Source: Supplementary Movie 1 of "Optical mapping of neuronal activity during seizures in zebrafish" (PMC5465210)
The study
The authors use a calcium sensor to record neuronal activity optically in living zebrafish larvae exposed to pentylenetetrazole (PTZ), a drug used to model epilepsy, at several concentrations, and compare it with behaviour.

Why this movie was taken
To record brain activity and tail movement together in one larva. It is a 4-day-old Tg(elavl3:GCaMP6s) larva in 15 mM PTZ. All neurons, including those of the spinal cord, express GCaMP6s (shown in grey, brighter when calcium rises). The larva lies dorsal side up with its head held in agarose and its tail free; no paralysing agent is mentioned for this movie. Single panel, whole larva, wide-field fluorescence, so signal from all depths is projected onto one plane. Whole-larva recordings were made at 33 Hz with 5 ms exposure. The movie covers 15 min, played at 5x real speed; the time since drug addition is not stated. Displayed with gamma 0.4, so brightness is not linear. No clock or scale bar is visible in the frames supplied.

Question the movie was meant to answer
How do brain fluorescence and tail position behave over time in this larva, and are they related?

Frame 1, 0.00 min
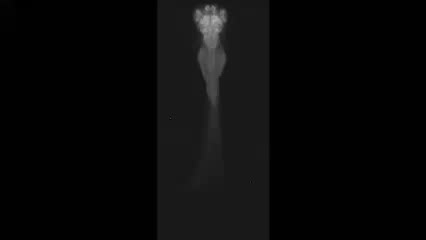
In this larva, the brain commands movement through hindbrain neurons that project into the spinal cord, where local circuits make motor neurons on the two sides fire alternately and bend the tail. GABAergic inhibition normally limits how far excitation spreads. PTZ blocks GABA-A receptors, so in other work excitation recruits neighbouring circuits until large populations fire together as a seizure. Each burst lets calcium into the neurons, and GCaMP6s reports this as a brightening that outlasts the spikes by a second or more, so it follows the envelope of activity rather than single spikes. With the head held and the tail free, the movie can test whether brain-wide discharges coincide with tail movement.

Here GCaMP6s signal is strongest in the paired optic tecta of the midbrain and in patches of the hindbrain behind them. Small forebrain lobes lie in front and the eyes on either side, where retinal neurons also carry the sensor. Signal falls along the spinal cord; the broad glow of the trunk around the yolk is probably autofluorescence and scattered light. The left and right brain look similar and no single region dominates, but resting sensor level and neuron density could explain this pattern, so one frame cannot separate rest from early hyperexcitability. The trunk is straight, and the barely visible tail end seems to curve to one side, though whether it is moving is unknown.

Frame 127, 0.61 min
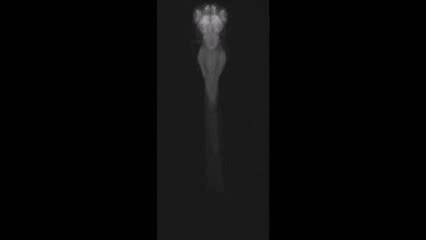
The spinal motor circuits go from quiet to active again: within about 2 s of the start the tail lies straight and sharply outlined, stays so for about 35 s, then smears into a fan that widens toward its tip at 0.61 min. That is what a beating tail gives when the muscles on its two sides contract alternately and the free end swings furthest. The straight resting tail also makes the spread seen at 0.00 min likely to be a movement rather than a fixed curve, so this is probably the start of a second bout.

The brain does not yet show a matching surge. During the rest the hindbrain dims by roughly a quarter to a third, more than the tecta do, mostly in the first 20 s, probably because neurons clear calcium left from the opening bout. The tail was still straight about 2 s before the fan, so GCaMP6s has had little time to rise. The dim brain therefore does not show that this bout runs without brain activity. An ordinary swim bout and the start of a seizure would look alike at this moment.

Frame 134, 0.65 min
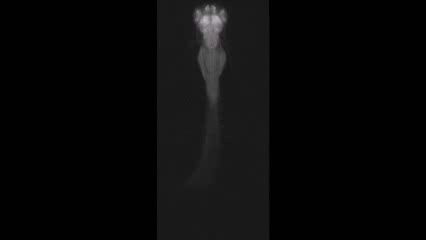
The spinal motor circuits stay active, and the output now favours one side. The rear half of the tail curves strongly to that side while the trunk near the yolk stays straight, so motor neurons on the inside of the bend are probably driving their muscle harder than those opposite. A faint straight tail remains beside the curved one. With 5 ms exposures, this double image probably comes from merged or compressed frames, so the curve could be one phase of a beat or a held bend.

The brain now brightens along with the movement. Within about 2 s of the first beating, GCaMP6s signal rises by roughly a third in both tecta and in the hindbrain behind them, and begins to rise in the cord, so the dim brain at 0.61 min reflected sensor lag. A rise on both sides fits many neurons firing together, as PTZ disinhibition would favour. Sensory feedback from the moving tail could also contribute, and a rise this modest suits an ordinary swim bout as well as a small seizure-like burst.

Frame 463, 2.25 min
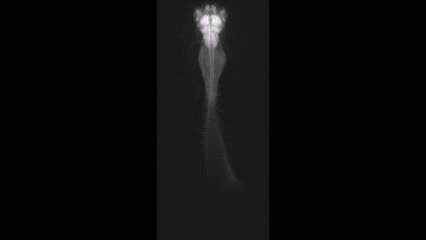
A series of bouts leads to a large discharge that now spans the midbrain, hindbrain and spinal cord. The tail beats at 1.23 to 1.31, 1.64 to 1.67 and 1.81 to 1.87 min. Each time GCaMP6s climbs in the tecta, hindbrain and cord during the beating, peaks as it stops, then drains while the tail lies straight. Motor output and brain calcium therefore rise together, probably through shared hindbrain drive, though sensory feedback could add to it.

From about 2.13 min the tail beats again, and this time activity keeps growing for 7 s. At 2.22 min the tail curls so far to one side that its tip points back toward the head. At 2.25 min it still sweeps to that side, opposite the 0.65 min bend, while hindbrain signal reaches about four times its resting level and the cord stands out as two parallel columns. The trunk glow barely changes, which argues against a change in illumination. The forebrain and eyes brighten much less, so recruitment is uneven. In other work 15 mM PTZ also spares the forebrain most (PMC9139036). This is the first good candidate for a seizure-like event. GCaMP6s is too slow to show whether brain or cord fired first.

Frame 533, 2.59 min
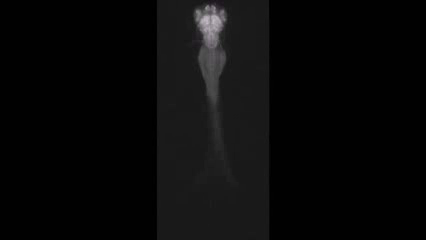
The discharge is winding down, but the spinal motor circuits still fire in separate bouts, and the brain takes part in them. GCaMP6s signal starts to fall in the tecta, hindbrain and cord from about 2.28 min, when the tail has nearly straightened. The tail is straight at 2.31 min although brain and cord are still bright, so high calcium here mostly records firing that has just passed. Between 2.40 and 2.43 min the tail fans out and then bends into an S. The hindbrain and cord rebrighten slightly with it, so the fall comes in steps because renewed firing interrupts it. Forebrain and eyes change less than the regions that were most strongly recruited.

At 2.59 min the tail spreads to both sides, as in beating, while the brain is at its dimmest of this interval. The tail was still straight about 1 s earlier, so this bout has only just begun and the sensor has not yet had time to report it. Late bouts could be afterdischarges of the same circuits or ordinary swimming.

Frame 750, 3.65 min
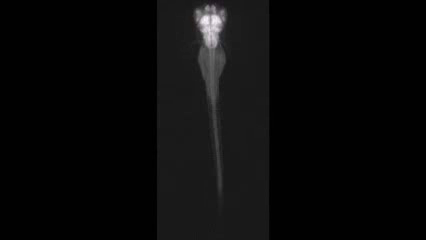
A second large discharge is now recruiting the midbrain, hindbrain and spinal cord, about 84 s after the one seen at 2.25 min. Between them the tail beats at 2.60 to 2.66 and at 2.81 to 2.89 min, and the tecta, hindbrain and cord partly rebrighten each time. A brief bout at 3.24 min brings only a small rise, and all three regions then fade to their dimmest by about 3.5 min. These smaller bursts probably engage the same circuits without full recruitment.

The discharge starts from that low point. At 3.56 min the tail fans to both sides as the tecta and hindbrain first brighten, and by 3.65 min GCaMP6s is bright in both tecta and along the hindbrain, with the cord again standing out as two columns. Forebrain and eyes change much less. Waning inhibition and recovery of neurons from earlier bursts probably set the interval, but two large events cannot establish a rhythm. The tail beats again at 3.62 min, so its gentle one-sided bend at 3.65 min, with a single sharp outline, is one moment of a continuing episode. As before, strong movement comes while calcium is still climbing.

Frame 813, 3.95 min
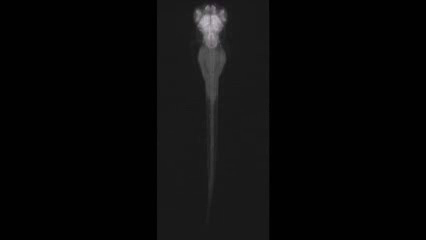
The discharge intensifies along the whole axis, drives a second extreme bend, then winds down over about 12 s. From 3.65 to 3.74 min the tecta brighten further, the hindbrain gains about half as much again, and the cord's signal roughly doubles, so recruitment strengthens most toward the tail. Parts of the tecta reach the display limit, which could hide a later peak there.

The tail swings to the side opposite its 3.65 min curve by 3.68 min, and at 3.70 min whips into a blurred bend of more than a right angle behind the yolk, approaching the curl seen at 2.22 min. Such a bend suggests a strong, nearly synchronous motor volley down one side, probably driven by hindbrain reticulospinal neurons. The tail is curved but sharp at 3.75 min and almost straight by 3.80 min, while brain and cord remain bright. Motor output thus clusters during the calcium rise and near its peak, and GCaMP6s outlasts it, fading in tecta, hindbrain and cord by 3.95 min, as after the first discharge.

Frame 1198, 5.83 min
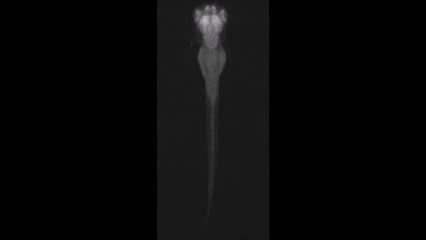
Smaller discharges of the midbrain, hindbrain and spinal cord follow one another and gradually shrink, each tied to tail beating. The largest comes at 4.09 to 4.15 min, when the tail swings in an S and then far to one side, and GCaMP6s in the hindbrain reaches about three times its resting level, half the rise of the previous discharge. Others follow at 4.44 to 4.53 and 4.65 to 4.70 min, so the signal still bright at 4.58 min is what the beating just before it left behind. Two brief bouts at 4.82 and 4.91 min leave no clear rise, and all regions fade to a low by 5.21 min.

Short bouts at 5.32 and at 5.49 to 5.52 min are followed by small rises. Brief swimming probably needs few hindbrain and spinal neurons, and the brain signal is small to match.

By 5.83 min the tail has been straight for almost 20 s. The tectum on one side has brightened by about a third while the other fades, and the hindbrain and cord stay low. Opposite changes in the two tecta make a display artefact unlikely. Excitation is probably rising locally in one tectum without spreading to motor pathways; in other work tectal networks are spontaneously active without external stimulation (PMC6021757).

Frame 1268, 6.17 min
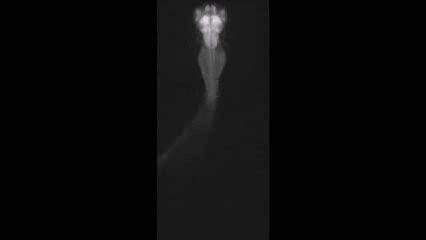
A third large brain-and-cord discharge erupts abruptly after about 37 s of motor quiet. The one-sided tectal activity seen at 5.83 min does not ramp into it: GCaMP6s there fades to its resting level by about 6.0 min, while hindbrain and cord stay dim and the tail lies straight and sharp. Local tectal excitation was probably still contained then, although a small trigger could be invisible in the summed signal.

Between 6.11 and 6.17 min, barely 3 s, both tecta, the hindbrain and the cord's two columns brighten together. At 6.14 min, as the brain first brightens, the tail already fans to both sides, so ordinary-looking beating opens the episode. So abrupt a rise suggests rapid recruitment through already disinhibited circuits, but its origin is unresolved. Forebrain and eyes brighten much less, as before.

By 6.17 min the tail bends sharply to one side behind the yolk, with blur across its sweep, so motor neurons probably fire a strong one-sided volley even though both cord columns are active. This discharge comes about 2.4 min after the last large one, against a previous gap of about 1.4 min, so large discharges recur irregularly, with smaller ones in between.

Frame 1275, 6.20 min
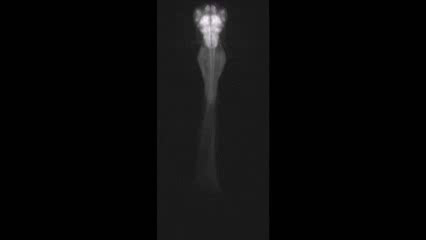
The discharge is still building in the brain while the spinal motor circuits switch from one large bend to smaller, repeated movement. Within about 1 s of 6.17 min the tail has returned near the midline, and at 6.18 and 6.20 min it is smeared into a fan widening toward the tip, as in beating with the two sides contracting alternately. The strong one-sided volley was therefore brief, and left-right alternation in the cord probably resumed. That alternation depends partly on glycinergic neurons that cross the cord (PMC10169611), and PTZ acts mainly on GABA-A receptors, so it is probably less affected. Passive recoil could explain the return, but less easily the continuing blur.

GCaMP6s meanwhile brightens further in both tecta and most clearly in the hindbrain, and both cord columns stay distinct. The largest bend thus came during the calcium rise, before its peak, fitting an early burst in descending hindbrain neurons. Continued firing or the sensor's slow rise could both explain the later brightening.

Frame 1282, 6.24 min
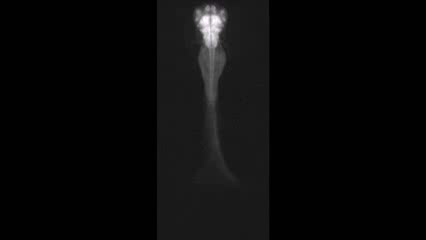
The spinal motor circuits keep producing large bends as the discharge grows, so the smaller beating at 6.20 min was a brief phase and not, as I suggested, a lasting switch away from strong volleys. By 6.21 min, under a second later, the tail swings far to one side, pivoting behind the yolk while the rear trunk is pushed the other way. By 6.24 min it curves to the opposite side, beside a faint fan. Each side of the cord therefore seems able to dominate in turn, which fits alternating motor drive surviving in PTZ. These views are too far apart to follow individual tail beats, so separate volleys to each side are also possible.

GCaMP6s rises further in both tecta and especially along the hindbrain, and the cord's columns stay distinct. Renewed large bends during this rise make continued hindbrain firing more likely than slow sensor kinetics alone. Descending hindbrain neurons probably sustain the motor drive, although sensory feedback from the moving tail could add to it.

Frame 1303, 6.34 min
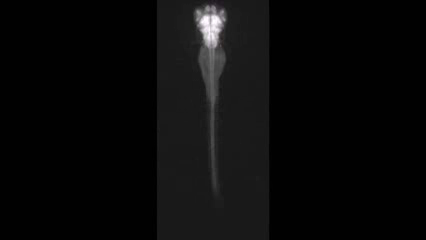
Motor output subsides over about 6 s while the midbrain, hindbrain and cord stay loaded with calcium. The tail forms an S at 6.27 min, with its body displaced to one side and its tip hooked back, so muscle bending differs along its length. That fits a bending wave passing tailward, as in swimming, better than one synchronous volley, and supports surviving alternation, although water drag on the tip could contribute. By 6.31 min the tail is nearly straight with a slight tilt, and by 6.34 min it tilts slightly the other way, so weak movement may continue.

GCaMP6s remains high in both tecta and the hindbrain, and the cord's columns stay distinct, so large bends again cluster around the rise. Descending drive has probably dropped below what strong contractions need, while slow calcium clearance or continued firing sustains the signal; motor fatigue is also possible.

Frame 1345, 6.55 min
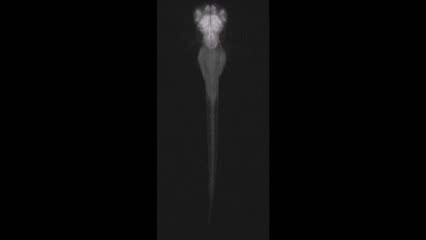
The third discharge is ending: motor output stops first, and calcium then drains from the midbrain, hindbrain and cord over about 12 s. The tail is straight by 6.38 min and stays nearly still, so the slight tilt at 6.34 min was probably the end of the bout. Unlike after the first discharge, no late beating shows, though views 2 s apart could miss a brief one.

GCaMP6s falls steadily in both tecta and the hindbrain, while the forebrain and eyes, which had risen far less, return close to their resting level. The rear and lateral hindbrain become dim, sparing narrow strips beside the midline, and the cord's two columns nearly merge into the trunk glow. The gamma display probably makes this fall look smaller than it is. With the tail already quiet, much of the remaining signal is probably slow calcium clearance, perhaps with some residual firing too weak to drive muscle. Since PTZ weakens GABA-A inhibition, potassium currents and depleted synapses probably help end the burst, but the movie cannot show this.

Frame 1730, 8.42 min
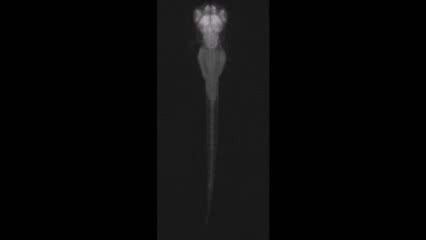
The larva is between large discharges, and its brain and spinal circuits still produce a run of swim-like bouts, each with its own small calcium rise. The first comes at 6.60 to 6.66 min, only about 16 s after the third discharge stopped moving the tail. The hindbrain roughly doubles its elevation above rest with it, so these circuits recover excitability quickly. At 6.87 to 6.93 min the tail fans to both sides again with a smaller rise, and weaker bouts at 7.01 and 7.22 min add little. About 30 s of motor quiet follow, and GCaMP6s falls to its lowest by about 7.7 min, most clearly in the hindbrain.

Beating then returns at 7.74 to 7.80, 7.92 to 7.95, 8.09 to 8.12 and 8.27 to 8.30 min. Tecta, hindbrain and cord brighten modestly each time and fade before the next bout. These rises are far below the large discharges, so they are probably swim bouts or small bursts that fail to recruit the wider network.

By 8.42 min the tail is nearly straight and all regions are dimming. One tectum fades more slowly than the other, but it was raised by the bout 7 s earlier, so this is leftover calcium or lingering local firing and not clearly new tectal activity.

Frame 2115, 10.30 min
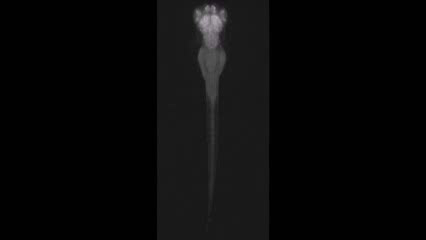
Midbrain, hindbrain and spinal cord circuits fire in repeated bursts of varying size, and the tail beats at the start of each. Beating at 8.56 to 8.59 min carries the hindbrain to about two and a half times its resting level, so the signal seen at 8.73 min is already on its way down. Smaller bursts follow at 8.82 to 8.85 and 9.18 to 9.20 min. The largest runs from 9.44 to 9.58 min, when the tail fans out repeatedly for about 8 s and GCaMP6s builds in the tecta, the hindbrain and both cord columns to about three times rest. By 9.67 min the tail is sharp and nearly straight while brain and cord are still bright, because the sensor outlasts the firing. As after the larger discharges, movement stops first and calcium then drains.

At 9.98 min the tail smears into a broad fan displaced to one side while hindbrain and cord are dim. This is a bout caught at its onset: beating continues to 10.08 min, and the hindbrain doubles its signal over those 5 s.

By 10.30 min the tail is straight, the cord columns have almost merged into the trunk glow, and tecta and hindbrain are fading toward rest. Motor circuits have probably returned to a quiet interval, with excitability still raised by PTZ.

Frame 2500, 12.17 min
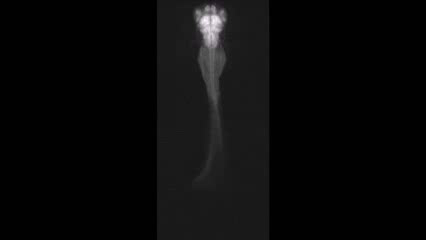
The midbrain, hindbrain and spinal cord now fire larger bursts closer together, and every burst drives the tail. Bouts at 10.46 to 10.52 and 10.69 to 10.78 min bring moderate rises. From 11.02 to 11.16 min a large discharge develops: the tail hooks far to one side, curves to the other, then fans, while GCaMP6s in hindbrain, tecta and both cord columns climbs to a peak at 11.16 min, the hindbrain at about four times rest. The bright brain with a straight tail at 11.23 min is its aftermath. Single-bout rebrightening follows at about 11.4 min.

Beating from 11.75 to 11.83 min drives another strong rise, and again the tail has just straightened when calcium peaks at 11.86 min. Brain and cord then fade by about 12.0 min before beating resumes at 12.07 min.

At 12.17 min brain and cord are bright once more while the tail forms a blurred S, its tip hooked opposite to the displaced rear trunk, as at 6.27 min. This is fresh firing and not calcium left from 11.86 min. Spinal alternation probably still shapes the movement. Deepening PTZ disinhibition could explain the closer spacing of strong bursts, but so could irregular timing.

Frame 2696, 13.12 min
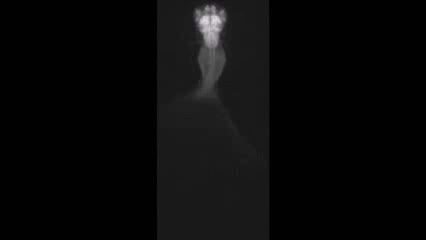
The midbrain, hindbrain and spinal cord fire a train of moderate bursts, rest briefly, then begin what is probably another large discharge, with the tail thrown widely to both sides. The tail is straight within 2 s of 12.17 min and GCaMP6s drains from the tecta and hindbrain, but beating returns at 12.33 to 12.39, 12.51 to 12.56 and 12.71 to 12.77 min, roughly every 11 s. Each bout rebrightens tecta, hindbrain and cord by a similar moderate amount before they have returned to rest. These bursts do recruit motor circuits, and something probably keeps ending them before they grow.

About 17 s of motor quiet follow, and the signal falls close to rest. At 13.06 min the tail fans out, at 13.09 min it hooks to one side, and by 13.12 min it sweeps nearly at right angles to the other side behind the yolk, with a faint limb opposite, probably from merged frames. Over the same 4 s both tecta and especially the hindbrain, including its rear and sides, brighten together. Brain signal is still below its 12.17 min level, so strong descending drive again accompanies the calcium rise, as at 6.17 min.

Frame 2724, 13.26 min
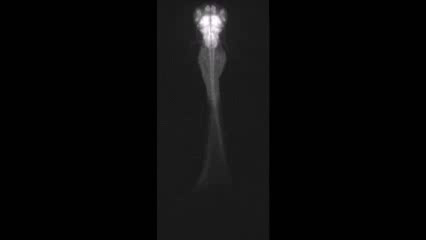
The midbrain, hindbrain and spinal cord are now in a full discharge, which confirms that the violent tail sweep at 13.12 min came at its onset and not after a missed peak. Over the next 8 s GCaMP6s keeps rising in both tecta and the hindbrain, where strips beside the midline become especially bright, and the cord's two columns sharpen farther along the trunk. Forebrain and eyes change much less, so recruitment is again uneven. Near-saturated tecta could hide a further rise.

The spinal motor circuits fire in episodes within this rise. The tail is nearly straight by 13.15 min, fans at 13.17, forms a large S at 13.19, tilts sharply outlined to the same side at 13.24, and fans to both sides again by 13.26. Much as at 6.17 to 6.24 min, a strong early bend is followed by beating and renewed large bends. Hindbrain drive probably stays high while spinal circuits still alternate sides, with calcium smoothing over the pauses.

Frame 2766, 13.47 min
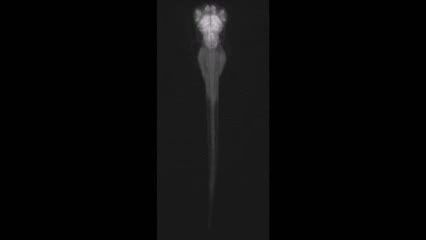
The discharge ends much as the third one did: motor output stops first, then calcium drains from the midbrain, hindbrain and cord over about 12 s. By 13.30 min, some 2 s after the beating, the tail is sharply outlined although GCaMP6s is still near its peak, so descending drive has probably fallen below what rhythmic contraction needs. The tail keeps a gentle one-sided bow until about 13.36 min, then nearly straightens as the cord fades. Weak residual motor tone on one side could hold it, but so could passive posture.

GCaMP6s falls steadily in the tecta and hindbrain, and the forebrain and eyes lose the smaller rise they had shown. The hindbrain strips beside the midline stay brightest, and the cord's two columns almost merge into the trunk glow by 13.43 min. Slow calcium clearance, perhaps with declining firing, fits this smooth decay. The repeated sequence suggests that PTZ leaves the mechanisms that end bursts working, whichever those are.

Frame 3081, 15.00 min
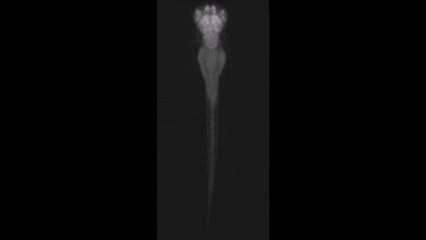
The midbrain, hindbrain and spinal cord reignite almost at once, then fire smaller bursts as they subside. Within 8 s of 13.47 min the tail beats again, hooking strongly to one side, and from 13.59 to 13.70 min GCaMP6s climbs in both tecta, the hindbrain strips and the cord's two columns to more than half the height of the previous discharge. Motor output had been silent for only about 17 s, so that discharge left no long refractory period. The straight tail at 13.72 min with a bright brain marks the end of this burst.

All three regions dim by 13.98 min, but further bouts at 14.03 to 14.11 and 14.26 to 14.32 min each bring a moderate rise. A smaller one at 14.70 to 14.76 min, with the tail curved to one side and blurred at its tip, lifts tecta and hindbrain only modestly. Both subside by 15.00 min.

Over the 15 min, beating and brain calcium are closely coupled in time. Almost every bout comes as hindbrain signal rises, and longer bouts bring larger rises. A bright brain with a still tail follows beating, and beating with a dim brain is usually its first moment.

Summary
Hindbrain neurons drive spinal circuits, which contract muscle on either side of the tail. PTZ blocks GABA-A receptors, so excitation that inhibition would normally contain can spread through these circuits, and GCaMP6s reports the resulting calcium load with a lag. In this larva, the tecta, hindbrain and both columns of the cord brightened together in more than 40 bursts over 15 min, typically about 20 s apart but irregular. Nearly all came with tail beating. Most were small. The largest built up with strong tail bending and peaked at about 2.28, 3.74, 6.34 and 13.30 min, when hindbrain signal reached four to five times its resting level. Further strong ones peaked at 11.16, 11.86, 12.19 and 13.70 min. The forebrain and eyes rose much less. Beating usually began with the calcium rise and stopped near its peak, and calcium then fell by half in about 5 to 10 s. By 15.00 min brain and cord were dim again and the tail straight. Seizure is the probable reading of the large discharges, but without electrical recording or a pre-drug baseline in this larva it remains an inference.

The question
The movie largely answers it: brain fluorescence and tail movement are closely related in time. Of 44 bouts after the opening one, 41 came with a clear rise in hindbrain signal, and longer bouts brought larger rises (rank correlation about 0.8). Nearly every hindbrain rise came with movement. A bright brain with a still tail, as at 2.31, 6.38, 9.67 or 13.72 min, follows beating, because calcium and the sensor decay slowly. Beating with a dim brain, as at 0.61, 2.59 or 9.98 min, is the first moment of a bout. Exceptions are few: brief bouts at 4.82, 4.91 and 7.01 min with little or no rise, and one-sided tectal activity at 5.83 min without movement. The relation does not show which fires first. In the paper's 30 s recording of a convulsion at 15 mM PTZ, small tail movements began within about half a second of the brain's first rise, and large bends followed 1 to 2 s later. GCaMP6s lag, partial saturation of the tecta and a single larva limit finer claims. Electrical recording of hindbrain and motor roots would settle the order.

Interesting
First, one tectum brightened by about a third around 5.83 min while the other faded, with hindbrain and cord dim and the tail still. It subsided about 9 s before the third large discharge, so local tectal excitation can stay contained under PTZ. This is a single event, and visual activity could contribute. Confidence is moderate. Light-sheet imaging in darkness, with tectal output neurons silenced, would test whether tectal activity ever starts a discharge.

Second, movement stops near the calcium peak and the fall comes after it (6.34 to 6.55 and 13.30 to 13.47 min). Hindbrain signal halves in roughly 5 to 7 s after many moderate bursts as well as after the largest ones, which favours slow calcium clearance and sensor decay over prolonged firing, while descending drive drops or muscle fatigues. I am fairly sure of the sequence but less so of its cause. Ventral root recording with hindbrain imaging would separate these.

Third, the tail bends to each side in turn and forms S shapes during discharges (6.21 to 6.27, 11.07 to 11.16 and 13.19 to 13.26 min), so left-right alternation and tailward propagation probably survive, perhaps through glycinergic commissural inhibition (PMC10169611). Confidence is moderate, because merged frames and water drag distort shape. High-speed tail tracking or paired ventral root recordings, with strychnine added, would test this.

